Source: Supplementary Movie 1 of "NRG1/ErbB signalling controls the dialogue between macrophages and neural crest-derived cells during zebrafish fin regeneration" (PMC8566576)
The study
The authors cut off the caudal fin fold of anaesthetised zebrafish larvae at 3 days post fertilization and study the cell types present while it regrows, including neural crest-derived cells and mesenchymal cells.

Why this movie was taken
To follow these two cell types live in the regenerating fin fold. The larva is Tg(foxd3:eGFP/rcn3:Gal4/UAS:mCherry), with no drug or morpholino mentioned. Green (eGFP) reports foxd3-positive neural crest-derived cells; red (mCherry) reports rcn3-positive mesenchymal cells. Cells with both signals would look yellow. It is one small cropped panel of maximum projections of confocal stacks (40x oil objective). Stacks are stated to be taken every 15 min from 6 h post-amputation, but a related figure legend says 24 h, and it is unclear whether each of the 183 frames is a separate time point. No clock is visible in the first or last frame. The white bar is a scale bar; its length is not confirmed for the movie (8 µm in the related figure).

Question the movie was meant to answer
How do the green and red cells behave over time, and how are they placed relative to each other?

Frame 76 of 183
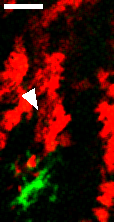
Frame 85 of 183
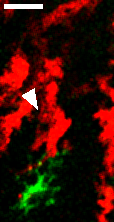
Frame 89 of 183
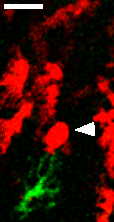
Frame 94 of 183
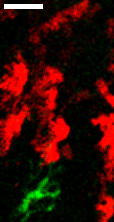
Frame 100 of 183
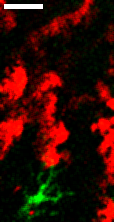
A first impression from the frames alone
A thin beaded mesenchymal strand bridges to the crest-derived cell and disappears just before mitotic rounding. Seen: at frames 83-85 a fine mCherry strand runs from the mesenchymal end past the foxd3-positive branches. A large piece at frame 83 is replaced by a beaded line, and two small mixed-signal spots lie on it at frame 85. By frame 88 the mesenchymal cell is smooth and ovoid and the strand is gone or reduced to specks. Inference: this may be a signalling filopodium (cytoneme-like) or a retraction fibre exposed as the cell starts to round up. If so, the mesenchymal cell also reaches back, so contact is two-way. The mixed spots could be adhesion sites, transferred material or crossings in depth.

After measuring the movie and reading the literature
Mesenchymal cell loses its arm before dividing
In the one cell division filmed, a thin red bridge between a fin mesenchymal cell and a neighbouring neural crest-derived cell, already present for about 25 movie frames, broke in the same frame in which the mesenchymal cell began to round up.

This rests on one division in one larva (1 of 1), seen only in projection. Whether it recurs, which cell owns the strand, and its depth cannot be tested here.

A mesenchymal cell beside a branched crest-derived cell divides between frames 90 and 91. The first reader saw a beaded red strand at frames 83-85 that vanished before rounding. The strand is real, far above its surroundings. It is gone by frame 88 while other red cells do not fade in the same way and the saturated fraction holds.

The timing needs correcting. A faint red path links the cell to red pieces among the green branches in 25 of 26 frames from 60 to 85, then in 0 of 14 frames from 86 to 99. At a stricter threshold only 14 of the 26 are joined, so the bridge is firm only in frames 79-85. It thins from frame 82 and breaks in the first frame in which the cell becomes more compact.

A side lobe beside the same cell falls to 0.48 of its brightness in that step and the strand corridor to 0.09. Red regions away from the cell fall no lower than 0.76, and such falls are rare at other places and times (0.07% of 5,497 overlapping windows). The lobe returns after division and varies later too, so it is support, not proof. Together this looks like process withdrawal at mitotic entry, which I hold at about 65%. The nearest published case is zebrafish endothelial tip cells, where less-protrusive cells retract processes on entering mitosis; other tip cells keep filopodia while rounding. Long pseudopodia are normal for fin mesenchymal cells.

Evidence against: the first red piece appears detached, beside the green cell, at frames 49-50. Pieces later split into shifting crescents, and other red bodies wander through the field. Material carried by an unlabelled macrophage would look like this (about 25%); macrophages do contact these crest-derived cells.

Signalling is not shown. Mixed spots overlap green no more than shifted copies. Red specks stay near the crest-derived cell, but one was beside it before the break, so transfer from the strand is unproven.

The paper uses the movie to show division in contact with the crest-derived cell. Its Fig. 3b appears to be frame 86, just after the break, with specks undiscussed. Supplementary Figs 2 and 3 do not show the strand. What is left as new is one example of a known behaviour in this cell type.

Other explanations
1) mCherry debris or vesicles in an unlabelled phagocyte lingering at the crest-derived cell (about 25%). For: pieces appear detached (frames 49-50), split into shifting crescents and blobs (71-79); other bright red bodies wander in frames 25-39; macrophages contact foxd3+ cells in this fin; the fading before rounding could be its departure. Against: every-threshold link in frames 79-85, loss timed to rounding. It may combine with the best explanation (an arm pulled by a phagocyte). Untested: no macrophage label.
2) Cytoneme-like signalling filopodium (about 5%). For: lies among green branches, lasts many frames. Against: overlap at chance; no functional marker.
3) Retraction fibre exposed by rounding: can account only for the last frames, since the link long precedes rounding; included in the best explanation.
4) Another cell or plane, coincident in projection (about 5%). Against: strand and side lobe fall together, rare elsewhere. Depth untested.
5) Bleaching, display step: excluded for the loss; not excluded as a contributor to the apparent onset at frame 60.

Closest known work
Nearest: PMC7619237 (passages opened): zebrafish endothelial tip cells; less-protrusive ones fully disassemble filopodia and rapidly retract processes on entering mitosis; elongated ones keep them. Same: process loss with rounding in a live mesenchymal-like cell. Differs: cell type, many cells, tested mechanism. Left as new: only one example in a regenerating fin mesenchymal cell, next to a crest-derived cell.
PMC4610218 (opened): tip cells round up while filopodial dynamics at the front are not markedly changed; so loss is not universal.
PMC7591588 (opened): fin mesenchymal cells carry long pseudopodia around actinotrichia; no division in passages read.
PMC3527495 (opened): fin fold mesenchymal cells become rounder after amputation, but those followed stayed in G0/G1, so rounding alone need not mean mitosis; here division was seen.
PMC7479939 (opened): vesicle-bearing airinemes pulled by macrophages; similar look, reported only in pigment cells at that date.
PMC9106588, PMC4910015 (abstracts only): adhesion loss and retraction fibres at mitotic entry.

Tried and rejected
Strand as a new pre-mitotic structure at 83-85: rejected. Mixed spots as special contact sites: not above shifted control. Bleaching or display step as cause of loss: rejected. A chance fall of the side lobe: unlikely (0.07% of other windows), though windows overlap and one event was chosen after seeing it. Tracked-base bottleneck measure fails at frame 91 and from 108 on, and gave lower, flickering values (12-82 in frames 61-85). Solidity before frame 86 is rough, as neighbours merge (area 647-1448). Times in minutes rejected: Movie 3 is also described as every 15 min but its clock advances 5 min per frame. Retention of specks as proof of transfer: rejected, depth unresolved.

